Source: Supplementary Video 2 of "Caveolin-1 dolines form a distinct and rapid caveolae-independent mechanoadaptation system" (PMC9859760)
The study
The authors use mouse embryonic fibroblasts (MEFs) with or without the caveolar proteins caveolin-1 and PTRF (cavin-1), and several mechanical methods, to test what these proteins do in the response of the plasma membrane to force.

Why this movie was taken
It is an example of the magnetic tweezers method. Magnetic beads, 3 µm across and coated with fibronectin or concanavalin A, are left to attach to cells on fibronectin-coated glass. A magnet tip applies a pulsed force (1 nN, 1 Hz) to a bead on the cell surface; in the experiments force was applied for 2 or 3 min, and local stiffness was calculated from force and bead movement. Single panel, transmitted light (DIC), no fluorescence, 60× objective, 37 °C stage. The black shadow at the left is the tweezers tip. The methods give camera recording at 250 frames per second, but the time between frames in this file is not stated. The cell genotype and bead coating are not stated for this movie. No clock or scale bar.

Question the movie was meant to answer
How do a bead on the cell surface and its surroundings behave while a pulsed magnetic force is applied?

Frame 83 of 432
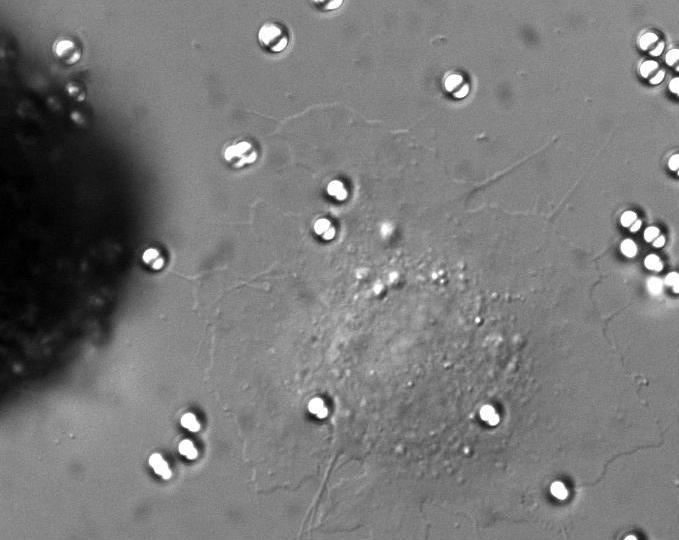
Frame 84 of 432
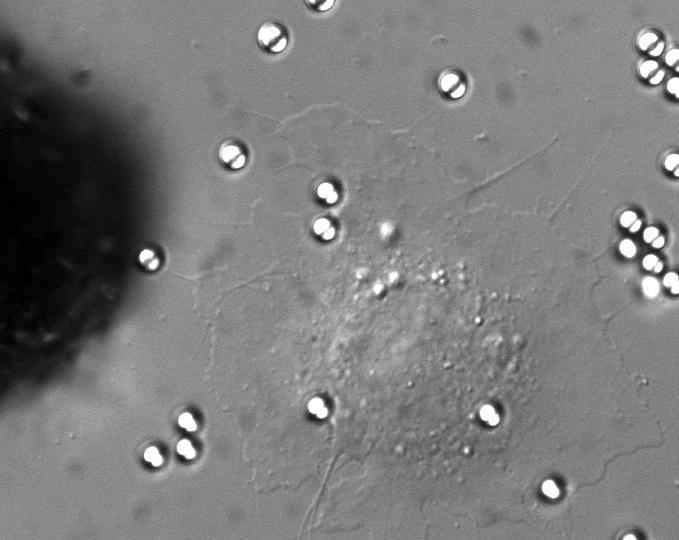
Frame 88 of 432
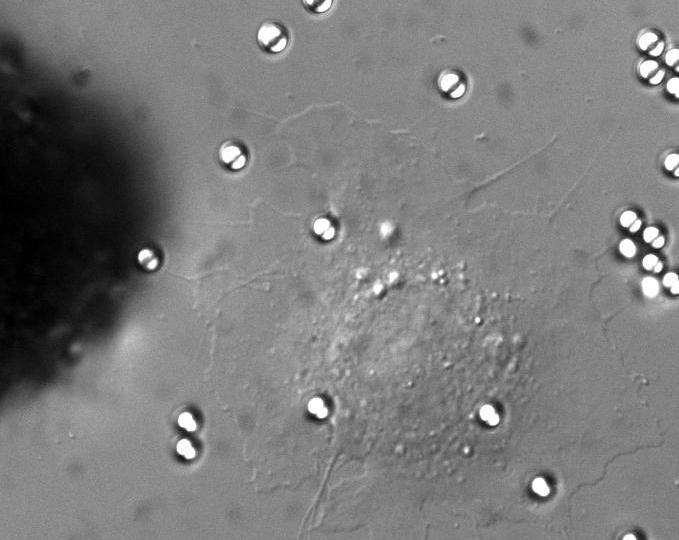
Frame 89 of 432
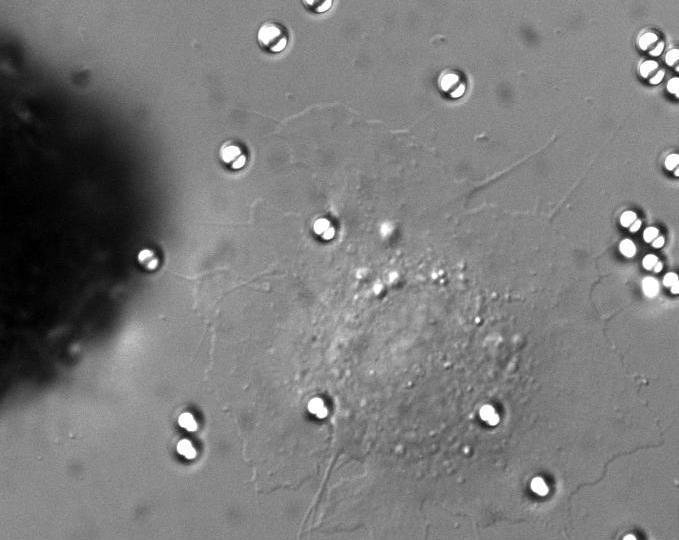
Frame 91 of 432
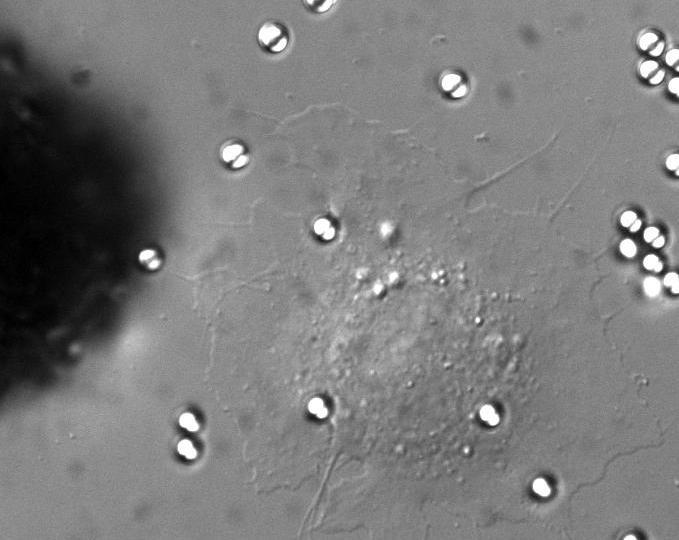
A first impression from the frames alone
A bead is dragged across the cell in growing steps while still recoiling. Seen: the bead advances with each pulse more than it recoils. It moves slowly at first, then in larger steps, covers about two and a half diameters (notes), and is lost between frames 120 and 121. It still recoils late in the drag, and the margin it left is not torn. The kymograph step near frame 120-121 supports capture by the tip. Inference: the footing slips while an elastic link persists, as with a lengthening membrane tether, sliding receptor bonds, or rolling with bond turnover. Acceleration suggests progressive loss of bonds, because the force gradient over this distance should be modest this far from the tip. A tether drawing on a membrane reserve would link directly to the caveola question.

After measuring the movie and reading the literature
Pulled bead creeps, recoils, then slides off cell
Under a steady series of magnetic tugs, one bead near the edge of a fibroblast first jumped, then crept in small steps, then took larger and larger steps while springing back only partly each time, and finally vanished from view, as a gradually failing attachment would.

What cannot be tested comes first. This is one bead, in one cell, in one movie. Coating and genotype are unknown, no membrane is labelled, and no second tweezers movie is available. The mechanism is therefore inferred.

The event is real. A bead near the far edge of the cell is carried over it by once-a-second tugs and is gone at frame 121. Two trackers agree to about 0.3 px, and the cell moves half a pixel or less while the bead travels 72 px.

The time course differs from the first reader's. The first pulse drove the bead 16 px, of which about 4 came back. Net gain fell to about 2 px for three pulses, rose to 4-5, then to about 10, and a last 21 px advance preceded its loss. Recoil occurs in all nine complete pulses and grows in pixels, but the recovered fraction falls during the acceleration. The visible margin did not shift. Capture by the tip is plausible, not shown: the tip's brightness step at 121 has no counterpart when another bead is lost at 349.

The magnet did not pull harder. Three other beads showed no rising recoil over these pulses, and the bead came only 5% nearer the tip during the acceleration. The attachment or the local surroundings must have changed. I favour an elastic, partly plastic footing losing bonds until it slides.

Against a membrane tether, the recovered fraction falls and nothing is seen behind the bead, although a thin tether could be missed. Recoil does not prove a membrane link, since two beads apparently outside the cell margin also spring back. Rolling cannot be tested. Attraction to a neighbouring bead may help: the path bends that way and ends 42 px from it, but the neighbour stayed still. Nothing here bears on caveolae.

Nor does it generalise. Of four lost beads, two left within two pulses and one left without a runaway drag. Growing oscillation also occurred in two beads that stayed.

The source paper's Fig. 2 and the text passages read show averaged stiffening, not this event. Incomplete recovery of beads pulled cyclically on fibroblasts is described, and creep attributed to partial detachment is an exclusion criterion elsewhere. What remains is a single example of acceleration before release, expected of a failing adhesion.

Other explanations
1. Lengthening membrane tether or membrane reserve as main cause (about 10%). For: recoil in pixels grows. Against: recovered fraction falls; no line behind the bead in the bead-centred average, residual sd 1.4 grey levels against contrasts of 21-27 for a visible margin and fibre. Those are thicker than a tether, so a thin tether is not excluded. No link to caveolae can be drawn.
2. Rolling with bond turnover (about 10%). Not testable: rotation of the bead is not visible here.
3. Magnetic attraction to the bead at (489,414) as main cause of the late acceleration and turn (about 15%; larger as a contributor). For: separation falls 104 to 42 px; net direction at pulses 6-7 is 45-50 deg, nearer that bead (56-57) than the tip (27); later nets are 34 and 22 deg. Against: that bead shifts under 0.5 px and the dragged bead did not end beside it. Size of this force not measured.
4. Loose, unlinked bead (under 5%). Against: repeated recoil over nine pulses. But recoil is not proof of a membrane link: two beads apparently outside this cell's margin (top2, right) also recoil, mostly completely. A thin unseen lamella there is possible.
5. Stage movement: rejected.

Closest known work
Nearest: PMC8061695 (opened), a review of a fibroblast pulled cyclically by a magnetic bead with permanent displacement after each cycle, recoverable plus plastic parts of one power law, and less plasticity after cross-linking (its ref. 57, Bonakdar 2016, not opened). Same: cyclic pull, partial recoil, irreversible increments. Left as new: re-acceleration to loss over 2.5 bead diameters, in one bead.
PMC8144563 (opened): 1 nN tweezers, FN beads; cells with continued creep after release discarded as active processes or partial detachment. Here the bead recoils.
PMC7417586 (opened): repeated pulses; plastic deformation may occur when bond rupture occurs.
PMC9747151 (opened): same set-up in Cav1KO MEFs, traces with and without reinforcement; its figures were not viewed, so such a drag may be shown there.
PMC3556026 (opened): FN beads in optical traps; not this event.

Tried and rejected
Stage shake. Single-tracker error. Force rise from approach or magnet output. Torn visible margin. Tether or trail: none found, inconclusive for thin tethers; path texture changed 3.00 to 3.25, controls 3.00 to 2.90 and 2.73 to 3.24, so no specific trail. Tip-brightness step as proof of capture: dropped, because it is absent at another loss. Growing amplitude as a forecast of loss: not specific. Pull directions fitted to a pole near (-2,213), inside the tip's shadow, but single beads scatter by tens of degrees. Tracks of the near-tip bead and lower pair from a check merged with neighbours and were not used. Correction to my earlier draft: the tip region got brighter, not darker, and beads' recoil ranges are restated from a check.

